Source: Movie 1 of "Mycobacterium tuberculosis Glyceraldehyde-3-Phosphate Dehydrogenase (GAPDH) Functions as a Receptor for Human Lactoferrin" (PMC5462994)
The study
The authors ask how Mycobacterium tuberculosis handles human lactoferrin (Lf), a host iron carrier protein abundant in lung fluid, and whether the bacterial enzyme GAPDH plays a part. They use bacteria in culture, purified proteins and infected human macrophages.

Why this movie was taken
It is the live-cell part of the infection experiments. THP-1 human macrophage-like cells, activated with PMA, were infected with the attenuated strain M.tb H37Ra expressing GFP (green, bacteria). About a day later they were put in serum-free medium and given human Lf labelled with Alexa Fluor 647 (shown in red, judging from the frames) at 4°C for 30 min. The protocol then moves cells to 37°C; whether filming covers this warming step is not clear. Yellow or orange means red and green signals overlap in the image. Single-panel live confocal movie, 41 frames; the macrophage itself carries no separate label. Frame interval, total duration and scale are not stated.

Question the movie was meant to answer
Where is the labelled Lf over time, relative to the cell and to the bacteria in it?

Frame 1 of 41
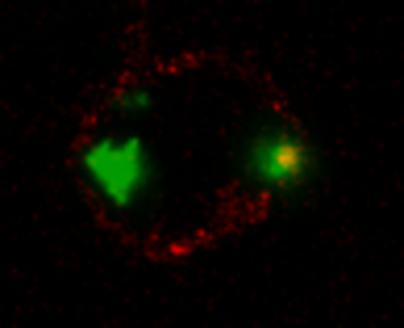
The system is a human macrophage carrying M. tuberculosis and competing with it for iron. Macrophages are known to bind lactoferrin (Lf) at surface sites, including receptors and proteoglycans, and to take it up by endocytosis. M. tuberculosis typically lives in phagosomes that resist maturation but keep exchanging material with early endosomes, so an endocytosed iron carrier could reach it. The experiment asks whether Lf takes that route.

At this moment most Lf is still at the cell surface: its puncta form a broken ring that outlines the otherwise unlabelled macrophage, while the interior is nearly empty. This fits loading at 4°C, which allows binding but largely stops endocytosis. A broader patch of puncta along one flank is probably membrane cut obliquely, or early uptake just beneath it.

The GFP bacteria sit near the periphery as a large, angular clump, probably several aggregated bacilli, a small dim group nearby, and a hazier clump at the opposite edge. The large clump has almost no Lf on it. The hazy one already overlaps a concentrated Lf spot, so some Lf may have reached these bacteria. However, the clump lies at the Lf-coated rim and is partly out of focus, so Lf on overlying membrane, or on bacteria still outside the cell, could look the same.

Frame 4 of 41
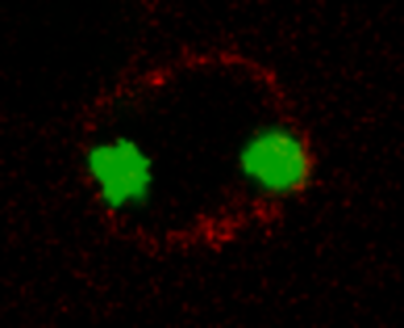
Lf is still held at the macrophage's periphery, with no clear sign yet of inward transport: its puncta rearrange along the outline, the patch on the lower flank persists, and the interior stays almost empty. Receptors may be drifting or clustering in the membrane, but the puncta cannot be followed individually. Over the same frames the weak Lf signal outside the cell more than doubles while the cell interior barely changes. Unbound Lf in the surrounding medium, which the intact cell excludes, would do this; a change in how deep the section lies could contribute.

The bacteria have probably shifted relative to the optical section rather than grown or moved within the cell. The hazy clump abruptly becomes a compact, bright aggregate while the small dim group fades out and the angular clump shows a lobed outline, all of which a tilt of the cell or focus drift would produce together.

In this section Lf mostly borders the outward-facing side of the newly sharp clump. Within the clump the Lf signal is only a few per cent of that in rim puncta, so this plane shows no clear Lf among its bacteria. This makes the earlier overlap more likely to be Lf on membrane covering the clump's edge, or a vesicle at another depth, than delivery to its bacteria.

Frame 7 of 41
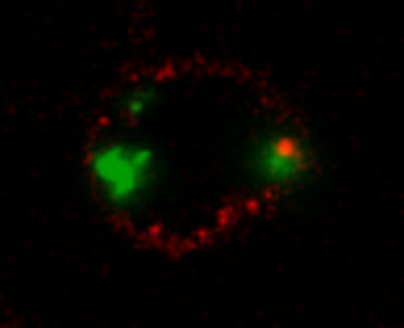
Lf is mostly still at the macrophage's edge, with the deeper interior almost empty. Its puncta brighten first along the upper rim, but this gathering does not hold: in the last frame the upper rim is dimmer and smoother again, while the diffuse patch on the lower flank is replaced by a string of beads. Because all of this happens in one step, together with a change in the bacteria, a new optical section explains it at least as well as ligand-bound receptors clustering before endocytosis. Some beads could be early endosomes just under the membrane.

The Lf signal outside the cell keeps climbing, to about four times its starting level, then drops in that same step to below where it began. A refocus away from an Lf-rich layer, or a change of the surrounding medium, could do this; the movie does not say which.

The bacteria held steady and then changed all at once: one clump turned hazy and the small dim group returned, much as in the first frame. That is best explained by a return to a similar optical section, not by loss of bacteria.

A compact Lf spot again overlaps the hazy clump, slightly inside the rim, so it was probably out of view rather than newly delivered. My earlier preference for covering membrane now looks too strong: an Lf-filled vesicle beside the bacteria, or Lf on the bacteria themselves, is at least as plausible, although overlap in one section cannot show a shared compartment.

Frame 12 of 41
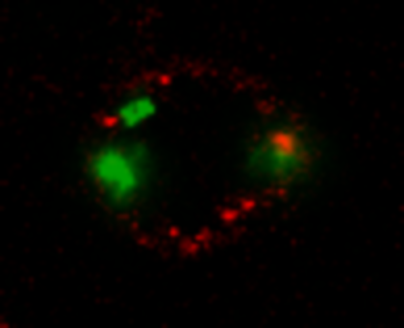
The macrophage continues to gather its Lf into discrete clusters, probably receptor-ligand patches or early endosomes just beneath the membrane. The fainter Lf between them thins around much of the rim, while along the lower flank a pair of bright puncta resolves and persists. They stay near the edge and the interior remains almost empty, so clustering is clearer than inward transport. Bleaching, Lf release or a changed section could also thin the rim.

The small bacterial group sharpens abruptly, then stays compact while the large clump gradually blurs; refocusing or tilt explains this better than growth. An Lf punctum on the group's outer side brightens, touches its end, then lies slightly apart: close proximity, but not evidence of delivery.

At the opposite edge, the Lf spot persists but broadens as the bacterial signal grows more diffuse. This persistence favours a stable Lf-rich compartment or membrane patch, perhaps at a different depth from most of those bacteria, so the overlap remains ambiguous.

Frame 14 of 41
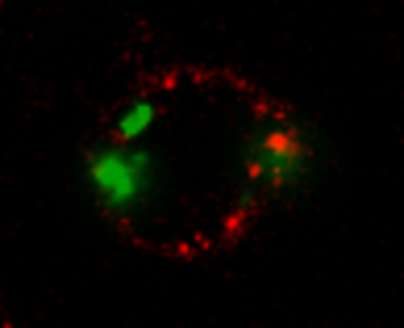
The macrophage now shows Lf puncta slightly inside its rim, consistent with early endosomes, but they are few and the deep interior stays empty. One appears above the lower flank and is gone a frame later, so it may have crossed the optical section.

More Lf lies around the hazy bacteria: their main spot becomes rounder and brighter, and a separate punctum appears on their inward side as one of the lower-flank pair disappears. That punctum could have travelled there along the cell edge, or simply come into focus; the sampling is too coarse to tell. A faint GFP streak, probably another bacillus partly in focus, emerges between this clump and the flank.

The small bacterial group turns steadily while the large clump keeps its orientation, suggesting local movement, perhaps of its phagosome, rather than rotation of the whole cell. Its neighbouring Lf punctum touches one end, then gives way to a dimmer patch there: contact, but no evidence that Lf has entered the bacterial compartment.

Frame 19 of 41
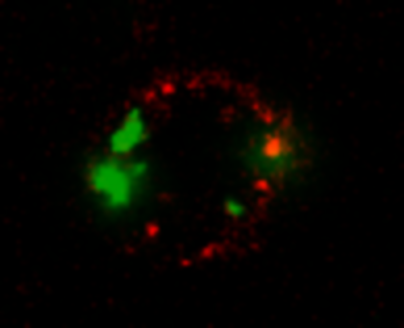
The macrophage now holds more Lf inside its outline, consistent with early endosomes leaving the cell edge. A bright punctum sits just inside the lower rim for two frames, fades, and another appears further along at the end; fainter patches also show inside the upper rim. None can be followed inward continuously, and most Lf remains peripheral. The lower-flank cluster spreads into dim specks, through either dispersal or a change of section.

The faint GFP streak sharpens into a compact body inside the rim, supporting a bacillus coming into focus. It stays apart from the bright Lf, then lengthens, probably by tilting, and gains a faint Lf fringe only in the last frame: possible contact, not yet delivery.

At the hazy clump, the Lf spot becomes compact and lies closer to the centre of the GFP haze, with stronger overlap. This favours a persistent Lf-rich vesicle or coated bacterium over rim membrane, but the bacteria remain out of focus, so a shared compartment is unproven.

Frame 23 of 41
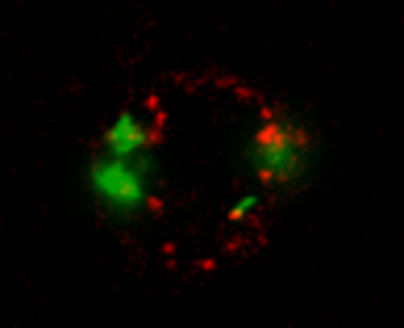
The macrophage now brings Lf into close contact with one bacillus inside its rim, the clearest encounter so far. The earlier Lf fringe vanishes, then a bright punctum, probably an endosome, appears beside the bacillus as it shows its full rod shape. The two stay side by side for two frames; then the rod abruptly swings round and one end overlaps the Lf. This could be docking or fusion of an endosome with the bacterial phagosome, but the swing suggests the rod may simply have tilted onto its neighbour, and one frame cannot show transfer.

Another Lf punctum moves stepwise from the lower rim toward the large clump, consistent with vesicle transport. Puncta also gather inside the rim beside the small group, which gains specks of overlap. The central interior remains nearly empty.

At the hazy clump, Lf shifts to one side of the GFP haze and fragments, so I now favour neighbouring vesicles over a coated bacterium there.

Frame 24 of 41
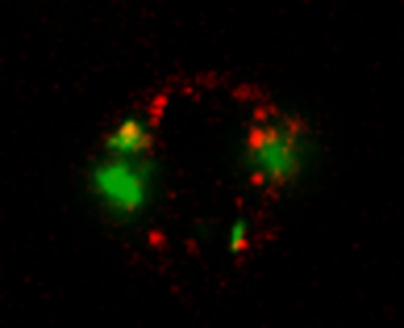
The macrophage now moves a bacillus and its Lf punctum together. Between the two frames the rod shifts toward the lower rim and turns more upright, yet Lf stays at the same end. Shared movement favours a physical link, perhaps an endosome docked to the bacterial phagosome, and weakens my earlier idea that the rod merely tilted onto a neighbour. However, Lf now sits mostly beside the tip with only a sliver of overlap, which argues against completed mixing.

The small bacterial group suddenly gains a bright, strongly overlapping Lf punctum, while the diffuse patch beside it fades. Lf may have moved onto these bacteria, but their outline and GFP brightness also change, so a new section could have exposed it.

Near the large clump, the approaching punctum is gone and one now lies nearer the lower rim, so inward transport there is less certain. The centre stays empty of both signals, probably because the nucleus fills much of it.

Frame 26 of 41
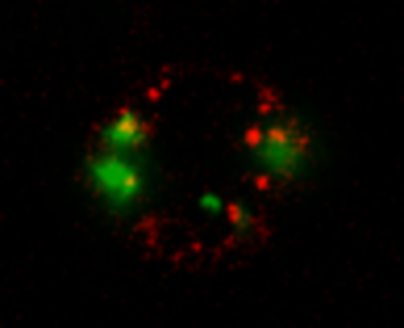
The macrophage now has Lf at all of its main bacterial groups. The large clump carried only a faint spot at frame 23, lost it in the next frame, regained a faint spot and now shows a compact, much brighter punctum within its outline. A vesicle reaching these bacteria would explain the gain, but the flicker fits one drifting in and out of the section above or below them equally well. The small group keeps its overlap through all frames, at varying strength, so a chance crossing is less likely.

The bacillus with its docked punctum separates partly: Lf overlaps the tip more strongly, then shifts inward as a doublet while the rod fades to a haze beside it. They remain neighbours, but the shift weakens my idea of a fixed link at one end. The curved body deeper inside is probably a second bacillus entering focus, since a faint streak preceded it there; it carries no visible Lf.

The lower rim's Lf reappears as a broken arc, so the section has probably changed too. Shared compartments remain unproven.

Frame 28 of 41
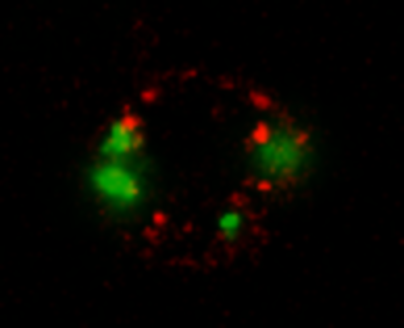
The macrophage's Lf rearranges at the bacteria, and the contacts differ. At the small group, the strong overlap first concentrates at one tip, then becomes a bright punctum mostly beside the bacteria, with only specks still overlapping. Yet the total Lf on and around this group hardly changes, so Lf has shifted position there rather than left: this fits an Lf-rich neighbour moving in or out of alignment, and argues against Lf mixed through the bacterial compartment. The large clump's punctum holds for a frame, then dims toward the edge.

The curved bacillus and its hazy neighbour give way to a bright body with a small knob, then to one compact body nearer the lower rim with a faint tail. They may have come together or tilted, so their identities are uncertain. Lf first touches this body, then remains behind as a dimmer, separate patch, arguing against a lasting link.

At the hazy clump, Lf over the GFP fragments and mostly disappears, while bright puncta persist alongside, favouring neighbouring vesicles. Two puncta appear inside the lower rim and one fades, consistent with endosomes crossing the section.

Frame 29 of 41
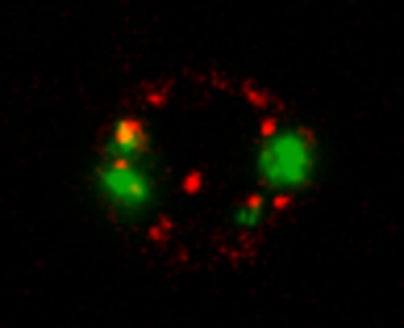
The macrophage now shows Lf deep in its interior for the first time: a bright, compact punctum, probably an endosome, lies well away from the rim and from any bacteria. It appears in the same step as a clear change of section, since the hazy clump abruptly becomes bright and lobed. Travel from the rim is unlikely: the bright punctum inside the lower rim near the large clump has gone, but it would have had to cross about a fifth of the cell's width in one interval, roughly four times the largest step I followed for a punctum earlier. A vesicle entering the section is likelier. However, the interior was empty when this same clump was sharp early on, so newly internalised Lf remains a good explanation for its being there at all. Its near-central position also weakens my idea that the nucleus fills much of that space.

Lf strongly overlaps the small bacterial group again, as a lasting Lf-rich neighbour shifting in and out of alignment would, and another punctum lies between this group and the large clump, which keeps a speck near its edge.

At the newly sharp clump Lf lies mainly at the edges, with little more than background among the bacteria, so neighbouring vesicles are likelier than Lf within it. The compact lower body gives way to two faint strands, one touching Lf at its tip, probably through the same new section or tilt.

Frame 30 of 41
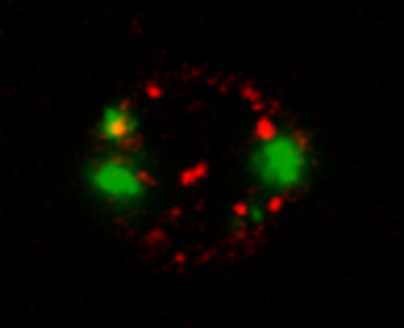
The macrophage keeps its deep Lf compartment for a second frame, which supports a real internal endosome over a passing flicker. The compartment stretches from a compact spot into two joined lobes, as an endosome might when it elongates or begins to divide, though two vesicles meeting or coming into line would look the same. It stays away from the bacteria, so not all internalised Lf is heading to them.

At the small bacterial group, Lf contracts from a broad cap to a compact spot within the GFP outline, even as the group shifts and changes shape. This strengthens the case for a lasting association, perhaps an endosome docked to or fused with the phagosome, but one vesicle above the bacteria could still explain it.

Contacts elsewhere are looser. The large clump loses its internal Lf speck while an elongated streak appears at its inward edge; the opposite clump has a brighter punctum alongside, without clear internal overlap; and Lf separates from the fading lower strands. Neighbouring vesicles explain these three best.

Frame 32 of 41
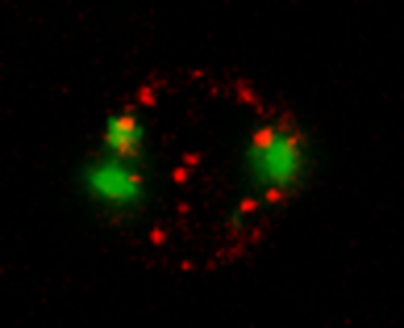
The macrophage's deep Lf compartment separates into two: its joined lobes become unequal with a narrow junction, then lie apart as a rounder, brighter punctum and a dimmer one. This ordered sequence favours an endosome dividing, as sorting endosomes are known to do, although two touching vesicles moving apart would look the same. Neither part heads clearly for bacteria.

At the lobed clump opposite the small group, the neighbouring Lf punctum stretches toward the bacteria, then rounds up over their inward edge with more overlap. This could be an endosome docking, but the GFP region also changes shape, so a shift in alignment remains possible.

The small group keeps its Lf, but the spot moves from within the outline to one end while a diffuse patch overlaps the other, weakening my case for fusion. The large clump's streak shrinks to a detached speck, then touches its edge again: recurrent contact. Between two lasting Lf puncta near the lower rim, a bacillus briefly appears rod-shaped and vanishes, probably by tilting out of focus, without clear Lf overlap.

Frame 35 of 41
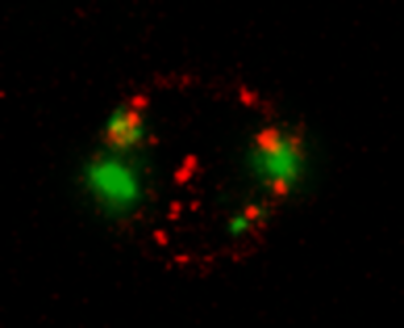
The macrophage now holds several Lf compartments in its deep interior, so endocytosed Lf is accumulating there. The two parts I read as a dividing endosome separate further in brightness, then press back together into a dumbbell. That corrects my preference for division: two vesicles repeatedly touching, or one compartment turning, fits better. Below them, one punctum becomes two, blurs, then reappears as a small cluster.

A bacillus returns to focus near the lower rim, against an Lf punctum that was already there, so the bacillus has come into view beside Lf rather than Lf being newly delivered to it. Lf touches the end facing the opposite clump. The rod lengthens with a sliver of overlap at the tip, then shortens as the Lf sits just beside it. Contact at the same end through these changes favours docking, without visible mixing. Around frames 23–25 the Lf lay at the end facing away from that clump, so this is a different bacillus, a rod that has swung round, or a contact not fixed to one pole.

At the small group, the compact spot gives way to overlap spread across the bacteria, then a streak, then a punctum at the edge with diffuse overlap remaining. This revives the case for Lf in or around their phagosomes. Lf beside the opposite clump enlarges and extends over its edge, perhaps by vesicles gathering, while the large clump loses its speck.

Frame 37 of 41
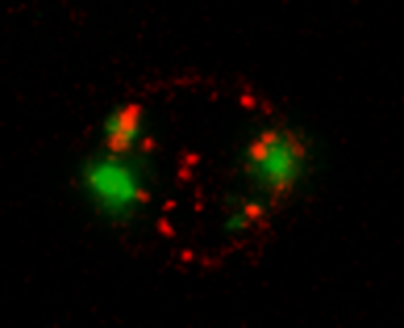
The macrophage now concentrates more Lf at the small bacterial group, apparently by bringing vesicles together. A rim punctum and the one at the group's edge first join end to end, then form a thick, bright body over its inward side, while the diffuse overlap at its lower end condenses into a second patch. Clustering or fusion of endosomes against the phagosomes would do this. The separate bodies favour Lf-rich neighbours over Lf spread evenly around the bacteria, though GFP also dims there.

The deep pair merges into one rod, then separates again, so repeated contact or a turning two-lobed compartment still fits better than completed division.

At the opposite clump, the enlarged Lf body breaks into a speck and a dim patch, then reappears as two puncta at the inward edge, so the gathering I suggested was not lasting fusion. A faint patch beside the large clump sharpens into a punctum touching its corner, another edge contact. The bacillus near the lower rim fades to a haze in place, as it would on tilting or leaving the section, while its Lf neighbour stays bright. They therefore lie at least partly at different depths, which neither supports nor excludes docking.

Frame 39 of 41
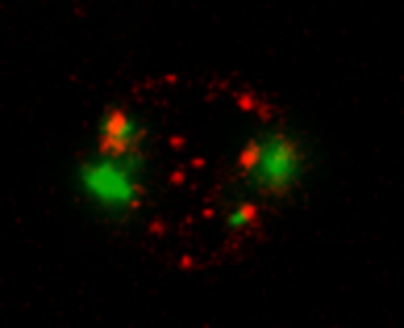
The macrophage keeps Lf concentrated at the small bacterial group, making this its most lasting Lf-bacteria association. The thick body shortens and spreads across the bacteria, then narrows to a spot flanked by GFP, while the lower patch persists as a loose mesh. Endosomes clustered on the phagosomes, or fused with some, fit this; Lf reaching the bacteria themselves is unproven.

The bacillus near the lower rim sharpens from a haze to a compact body with Lf against the same end as before. Recurrent end-on contact favours docking, with little visible mixing.

Deep inside, the touching pair moves steadily apart over both steps, and a third punctum appears above them. They now look like separate endosomes, although the newcomer may simply have entered the section.

Elsewhere contacts stay peripheral. Lf at the opposite clump dims, then reappears as one bright body just outside the GFP, and the large clump's corner punctum gives way to a faint streak and a speck.

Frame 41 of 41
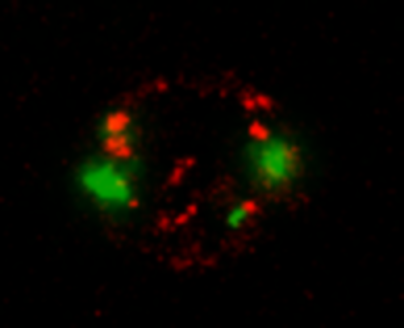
The macrophage ends the movie with Lf both at its rim and inside, most persistently at the small bacterial group. There Lf condenses from a long body and a lower band into two bright masses, with only a GFP haze left around them. Clustered or fusing endosomes against the phagosomes would do this, but GFP fading out of focus also contributes, so Lf uptake by the bacteria is not shown.

The lone bacillus lengthens and curves while Lf stays at the same end through all three frames, strengthening the case for docking without mixing. The large clump gains a faint internal Lf speck that lasts two frames and keeps its corner punctum. At the opposite clump, the bright Lf body slides along the edge, as a mobile neighbouring vesicle would.

Deep inside, the three puncta draw together, then become a dimmer rod with a small neighbour. Their earlier separation was therefore not lasting; endosomes probably meet and part repeatedly, or drift through the section.

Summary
The macrophage binds Lf at its surface and internalises some, probably in endosomes, which then lie against compartments holding M. tuberculosis. Times are frame numbers because no interval is given. At frame 1, Lf forms a broken peripheral ring around a nearly empty interior, with one ambiguous overlap at a hazy bacterial clump. Weak Lf signal outside the cell rises about fourfold by frame 6 while the interior stays dark, then falls in one step at frame 7, when the bacteria also change focus; a refocus or a change of medium could explain this. By frames 7–14 the ring consists of rounder puncta, some just inside the edge, though part of that coarsening coincides with the refocus. Around frames 23–24, Lf contacts a lone bacillus at one end and appears over the small bacterial group. By frame 26 it overlaps parts of all the main groups, though several contacts later loosen. Deep puncta appear from frame 29, away from bacteria and together with another change of section, and become more numerous by frame 35. From frame 37 to 41, Lf is most concentrated at the small group, while the two large clumps have mainly edge contacts. Some Lf remains at the rim throughout. Repeated focus changes or tilting account for many apparent changes in the bacteria.

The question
The movie answers this partly. Labelled Lf is mainly peripheral at first (frames 1–14) and later occupies both the rim and the interior (frames 29–41). The deep Lf persists for thirteen frames, and the interior was empty when the opposite clump was in sharp focus early on (frames 3–6), so uptake by the macrophage is better supported than a change of section alone. Some Lf comes to lie beside or over bacteria: most persistently at the small group (frames 24–41, with fluctuating overlap) and end-on at a bacillus (frames 23–25, 33–35 and 39–41). At the small group, Lf on and around the bacteria rises about fivefold between frames 20–22 and 30–34, while its GFP falls by only about a fifth. Other Lf stays away from bacteria (frames 29–41). This supports Lf reaching the neighbourhood of bacteria, but a single optical section cannot separate a shared phagosome from a vesicle above or alongside it. The movie does not show bacterial uptake of Lf or iron, or test GAPDH.

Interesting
First, bacterial groups differ in Lf association: the small group holds it while the adjacent large clump has little (frames 26–41). Their phagosomes may differ in maturation or access to endosomes. I am moderately confident in the difference, since Lf is clearly seen over equally bright GFP elsewhere, and less in its cause, since vesicles at other depths are missed. Volumetric imaging with Rab5, Rab7 and LAMP1 markers would test this.

Second, Lf repeatedly lies against the same end of what is probably one bacillus (frames 33–41), suggesting docking of an endosome on its phagosome. At frames 23–25, however, Lf lay at the opposite end of a rod in the same region, so a preferred pole is not established unless that was another bacillus or the rod turned round. Confidence is low because the rod leaves focus. Fast 3D tracking with a phagosome-membrane marker, followed by correlative electron microscopy, could distinguish docking from fusion.

Third, deep Lf puncta repeatedly join and part (frames 30–41). This may reflect transient endosome contacts or one turning compartment. The pattern is fairly clear, the mechanism uncertain. Fast volumes with Rab11 and LAMP1, with and without microtubule disruption, would test trafficking and fate.

